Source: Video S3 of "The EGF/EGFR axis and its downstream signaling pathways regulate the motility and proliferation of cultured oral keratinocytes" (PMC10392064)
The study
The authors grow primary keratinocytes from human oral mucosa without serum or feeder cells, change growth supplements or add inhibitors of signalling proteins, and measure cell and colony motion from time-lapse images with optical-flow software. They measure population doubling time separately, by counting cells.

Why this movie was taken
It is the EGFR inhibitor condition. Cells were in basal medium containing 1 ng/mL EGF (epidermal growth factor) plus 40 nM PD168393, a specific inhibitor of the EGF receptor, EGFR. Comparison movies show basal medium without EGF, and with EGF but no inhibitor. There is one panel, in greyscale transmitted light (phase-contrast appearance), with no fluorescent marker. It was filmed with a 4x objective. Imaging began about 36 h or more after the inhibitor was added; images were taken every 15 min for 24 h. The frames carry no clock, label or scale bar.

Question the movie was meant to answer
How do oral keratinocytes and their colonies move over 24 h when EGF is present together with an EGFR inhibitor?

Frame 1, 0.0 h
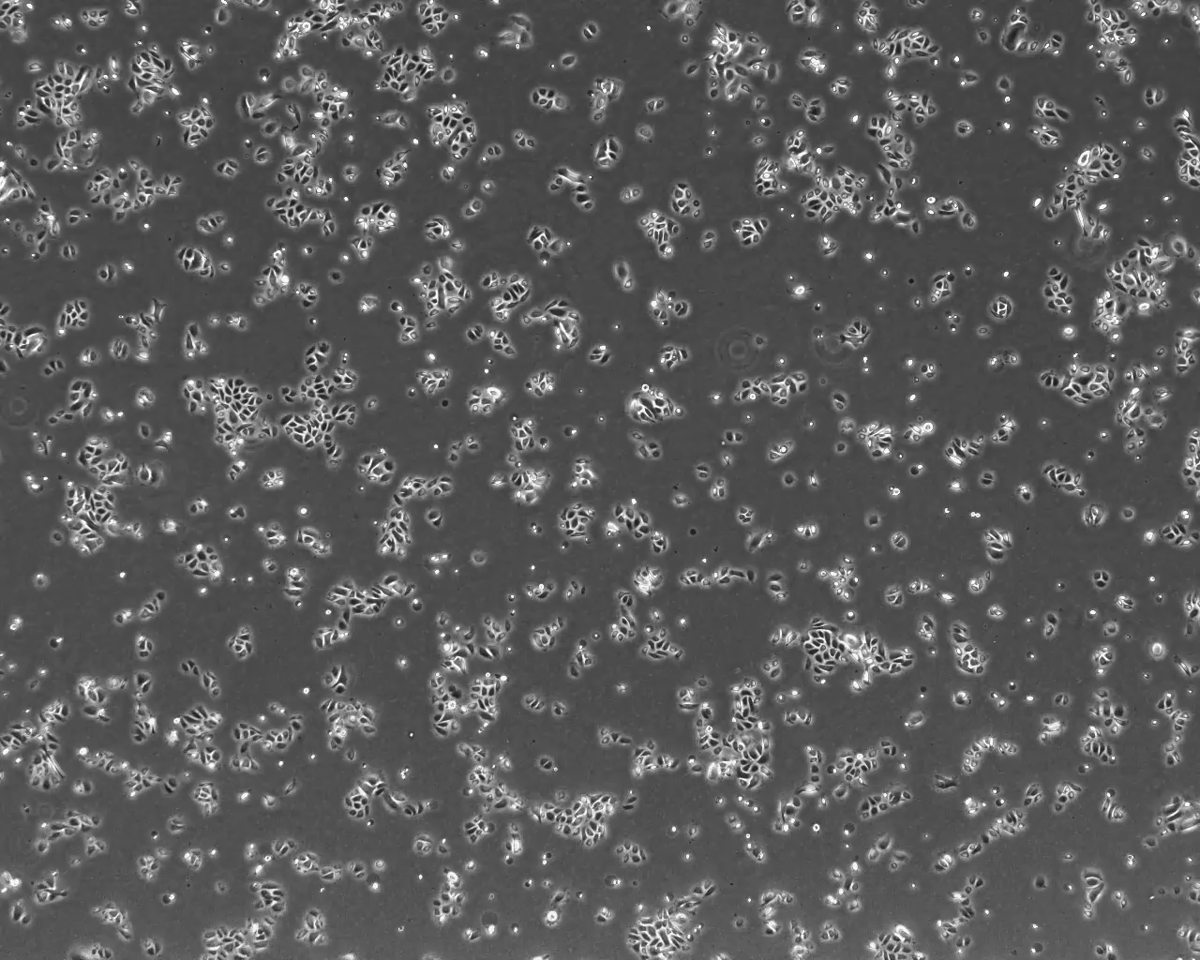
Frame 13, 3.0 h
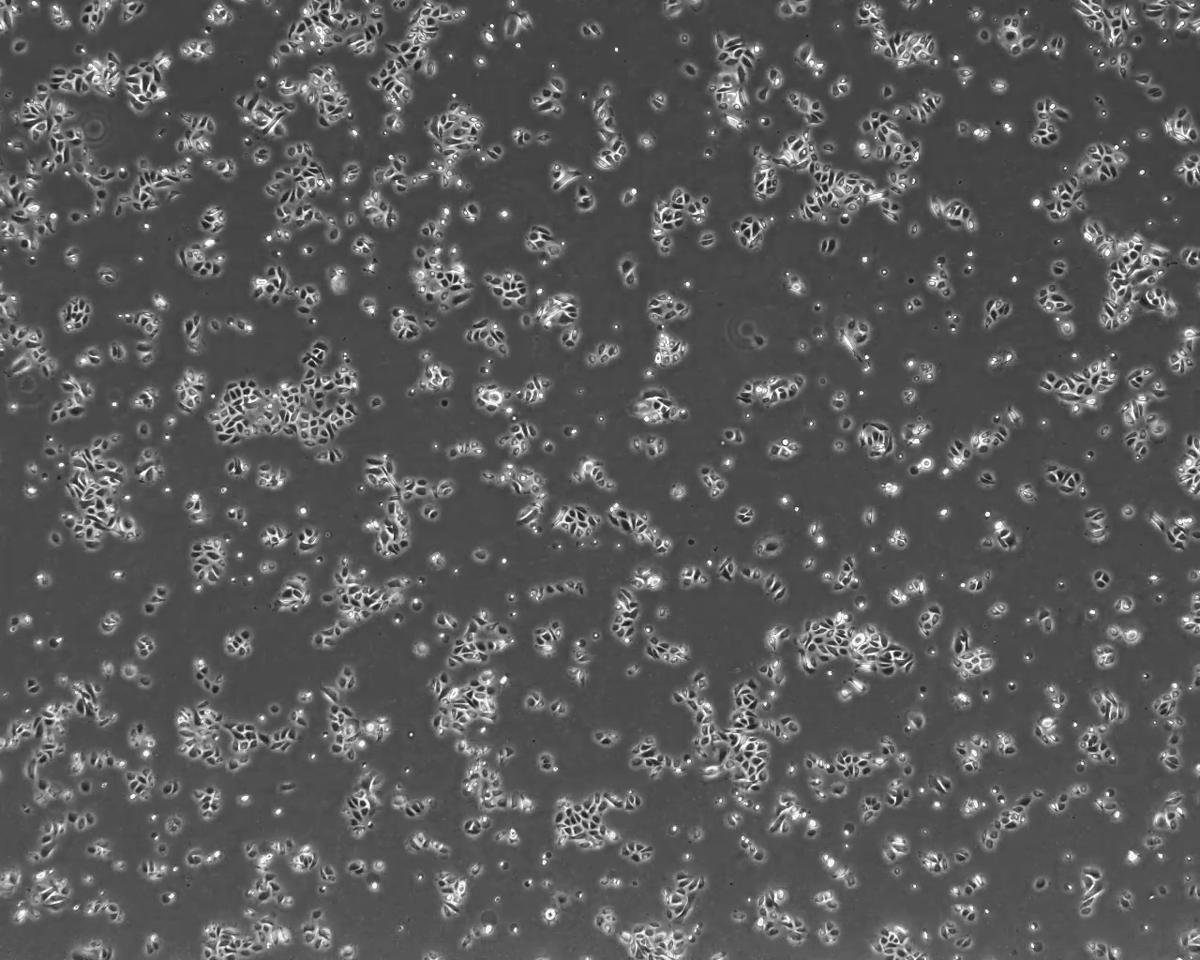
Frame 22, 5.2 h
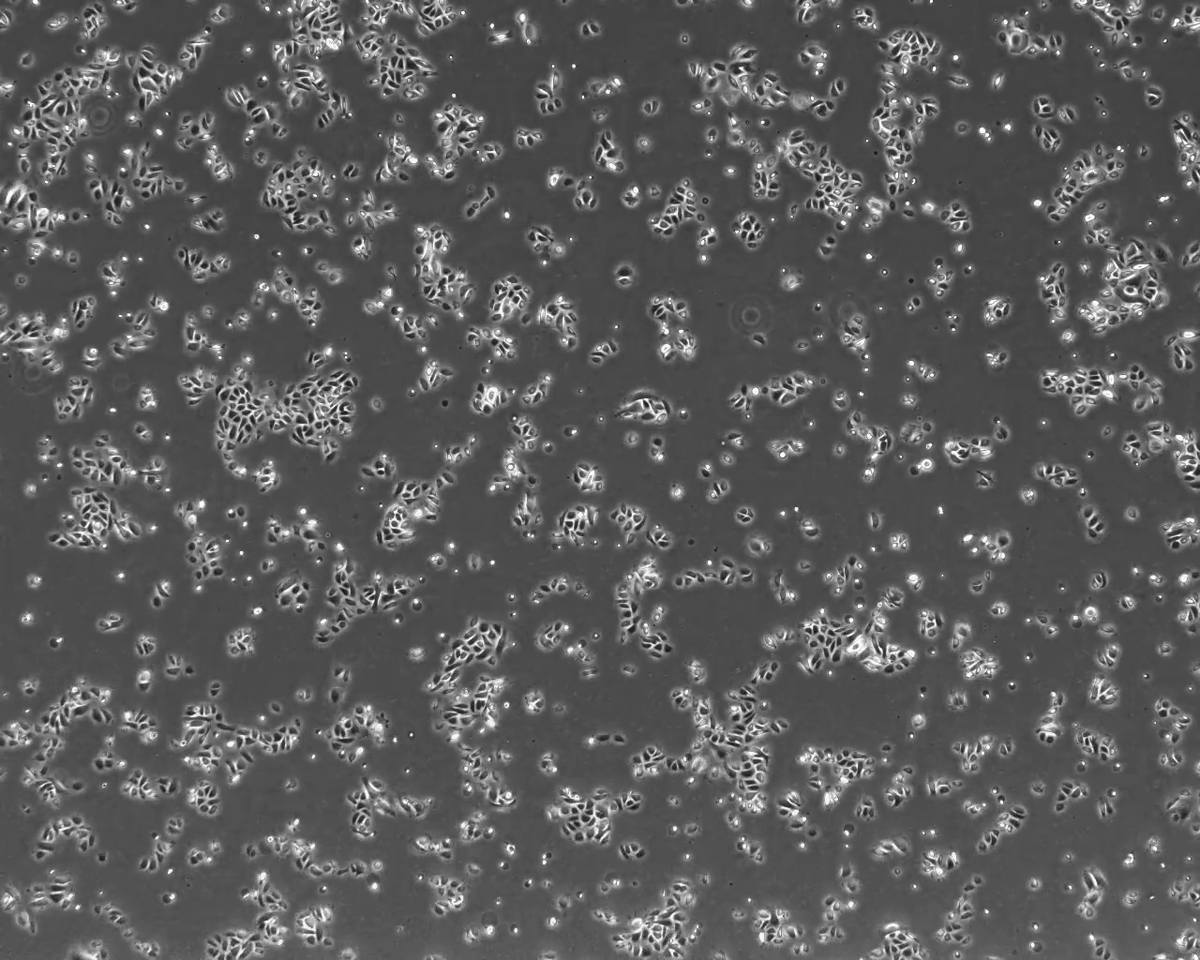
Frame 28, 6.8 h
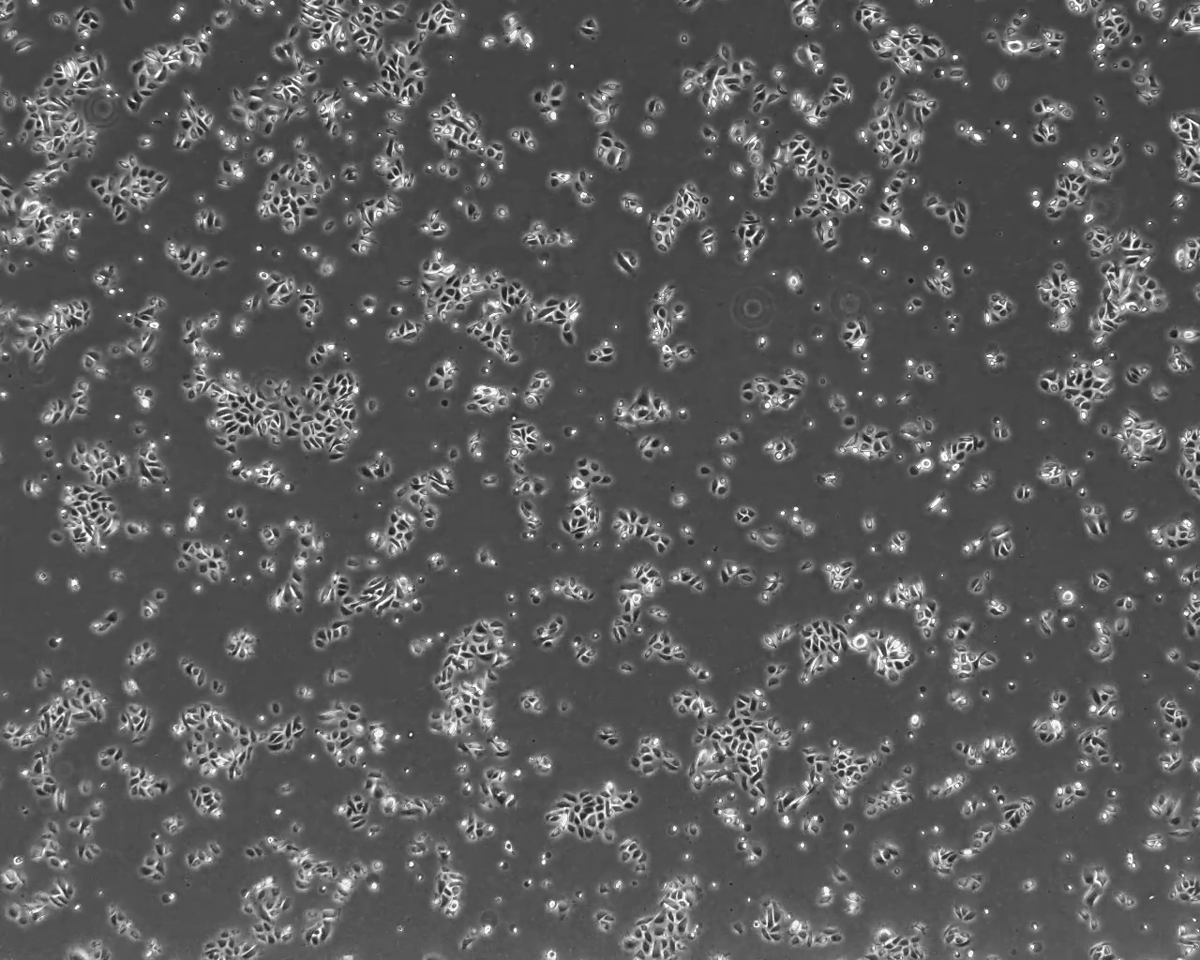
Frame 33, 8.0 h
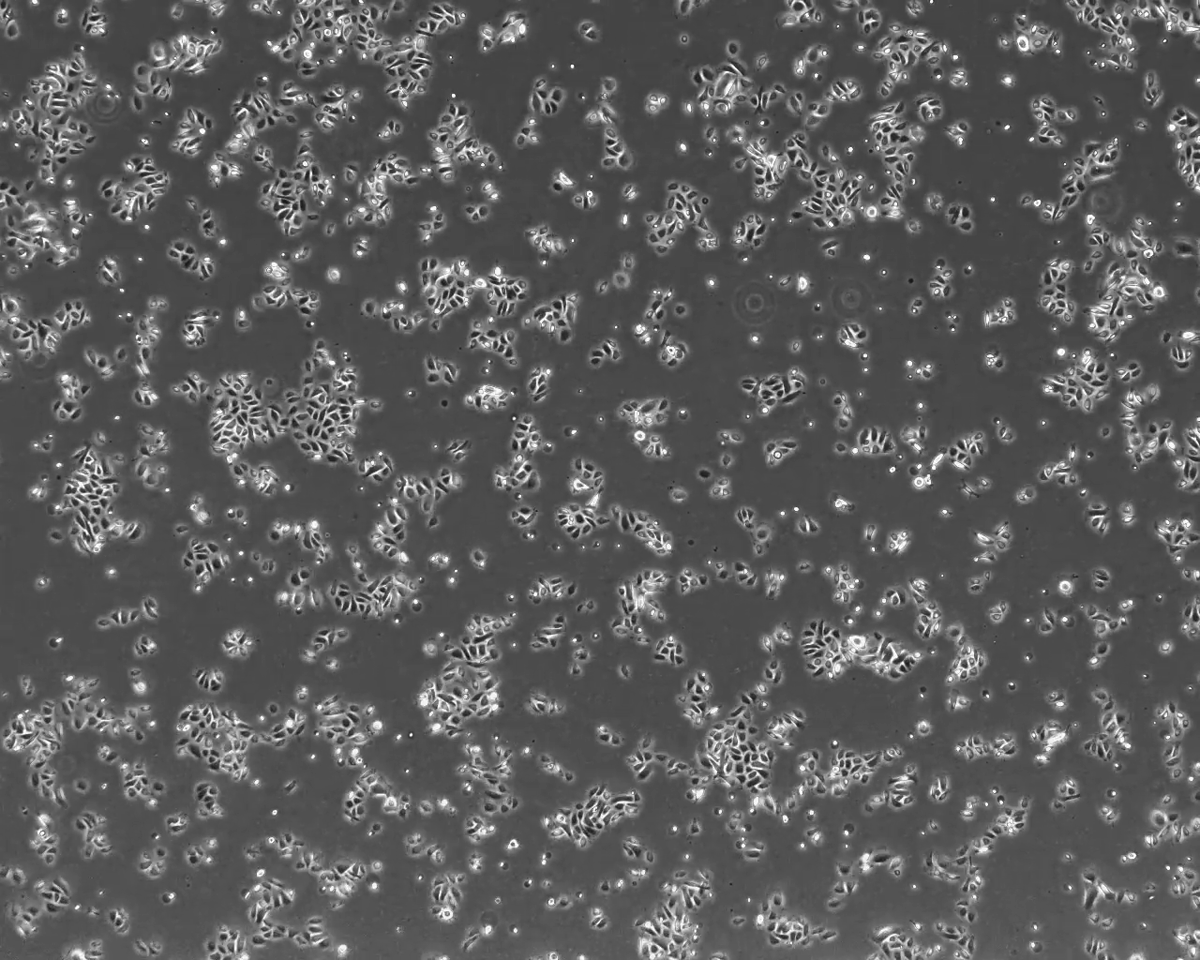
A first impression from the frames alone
Keratinocytes speed up about twofold while a covalent EGFR inhibitor is nominally present. Seen/measured in the notes: movement rises about 1.7-fold by 8 h and a little over twofold by about 12 h, then stays there. It occurs in all parts of the field, and the no-EGF field rises only about a quarter over the first 12 h. Established: PD168393 binds EGFR covalently, so recovery would require new receptor or loss of active drug, and imaging began 36 h or more after addition. Inference: EGFR signalling may be recovering, cells may be switching to an EGFR-independent drive, or rising density may stimulate crawling. If the block fades during filming, a 24 h average speed would mix two physiological states.

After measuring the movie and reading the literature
Cells regain speed despite a growth-receptor blocker
In one filmed culture, mouth-lining cells kept in a drug that blocks their growth-factor receptor sped up about twofold over 12 hours, a rise that the paper's own averaged graphs show in weaker form but its text never discusses, and whose cause was not tested.

What caused this speed-up was not tested: there is one PD168393 movie, and nobody measured phospho-EGFR or drug during these hours.

What is seen is clear. In EGF plus the covalent EGFR inhibitor, the typical cell moved about 1.1 px per 15 min at the start of filming and about 2.4 px by 12-15 h, then stayed there. Speed rose more than 1.5-fold in 12 of 12 tiles of the field, against 0 of 60 tiles in five other movies; no-EGF rose about 1.3-fold, EGF, LY294002 and PP2 fell, U0126 stayed flat. Only self-consistent matches give the same result (0.97 to 2.15 px). Imposed shifts are recovered early and late, and static debris stays at the noise floor. All four local-density strata rise, isolated cells most.

Why is inference. Drugged cells pass the no-EGF level at about 4-6 h and reach the range of the EGF field, whose cells were slowing. That resembles return of the EGF response after a single dose given at least 36 h earlier, and printed EGFR turnover times fit. But several facts oppose full recovery. Doubling time, counted after imaging, was still long. Blots show less phospho-EGFR and more E-cadherin, at an unstated time. Coverage growth was higher late but uneven. An EGFR-independent drive predicts the same movie, and density acting through the medium is not excluded. Since U0126 leaves speed high, a phospho-ERK readout alone would not decide; phospho-EGFR and re-dosing would.

The paper already plots the rise. In Fig 3A the averaged curve climbs from about 32.7 to 38.2 um/h and crosses no-EGF near frame 30. It rises in 6 of 6 panels that include this drug (also 4A, 5A, S1A, S2A, S3A), which overlap in samples. Yet it ends below EGF in 6 of 6, falls again in 3 of 6, and ends clearly above no-EGF in 3 of 6. So the direction is general, while the twofold size and the approach to EGF speed belong to this field. The text mentions only lower speed. The same laboratory earlier warned against averaging a drifting speed; the equal 24 h means of no-EGF and inhibitor cultures in Fig 3B hide curves that cross.

Verdict: real, plotted but unremarked, smaller in the averages, mechanism open.

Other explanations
1. EGFR-independent drive (other receptors, adaptive rewiring, conditioned medium): 0.28. Predicts the same movie; fits persisting slow proliferation and low phospho-EGFR better. Not testable here.

2. Rising density or coverage stimulates crawling: 0.12. For: the group saw a slight rise over 4 h from 30% confluency, flat at 50%, decline at 70-90% (PMC8128884). Averaged curves that rise then fall fit an optimum density. Against: 4 of 4 local-density strata rise, isolated cells most; EGF and LY fields with similar starting density (2.3 and 3.0 neighbours vs 2.3) fall. Medium-borne density effects are not excluded.

3. Warm-up or handling recovery: 0.08. For: averaged no-EGF curve rises in its first ~10 frames, and the drug curve in Fig 4A rises fastest at the start. Against: in the movie it lasts 12 h; other fields do not share it.

4. Field-specific change, such as loss of unhealthy cells: 0.06. The amplitude (2.2x vs about 17% in Fig 3A) may be special to this field; direction is not (6 of 6 panels).

5. Image or tracker artefact: about 0.01.

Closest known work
Nearest: PMC10392064 (source, opened): the same rise in N=10 averages, smaller. Left as new: only the per-cell, tile-wise and density-matched check of one field, and pointing out that the rise goes unremarked.

PMC8128884 (opened, passages): same laboratory and index; speed drifts with starting confluency over 4 h, and a rising or falling speed is called unsuitable for a mean. No inhibitor.

PMC4672139 (opened, passages): EGFR turnover times; no motility.

PMC13516021 (opened, passages): effect of covalent inhibitors lasts until the target is resynthesised, modelled for KRAS and EGFR drugs in tumours; no migration.

Searches gave no direct match for keratinocyte speed regained under a covalent EGFR inhibitor in titles and abstracts; unread full texts may hold one.

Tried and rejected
Raw frame difference rose 1.78-fold, coverage 1.45-fold; the no-EGF movie gave nearly the same excess (1.86 vs 1.54), so this measure does not show a special speed-up in the drug. A first detector also took dark background beside cells; replaced. Cell counts from dark-body detection are noisy (424, then flat near 565, then 741) and were not used for doubling time. Drift, spliced frames, tracker saturation and mismatched pairs were checked and do not explain the rise. Local density tested and disfavoured. Not runnable: second PD168393 field, phospho-EGFR over time, re-dosing, global or medium-borne density effects.

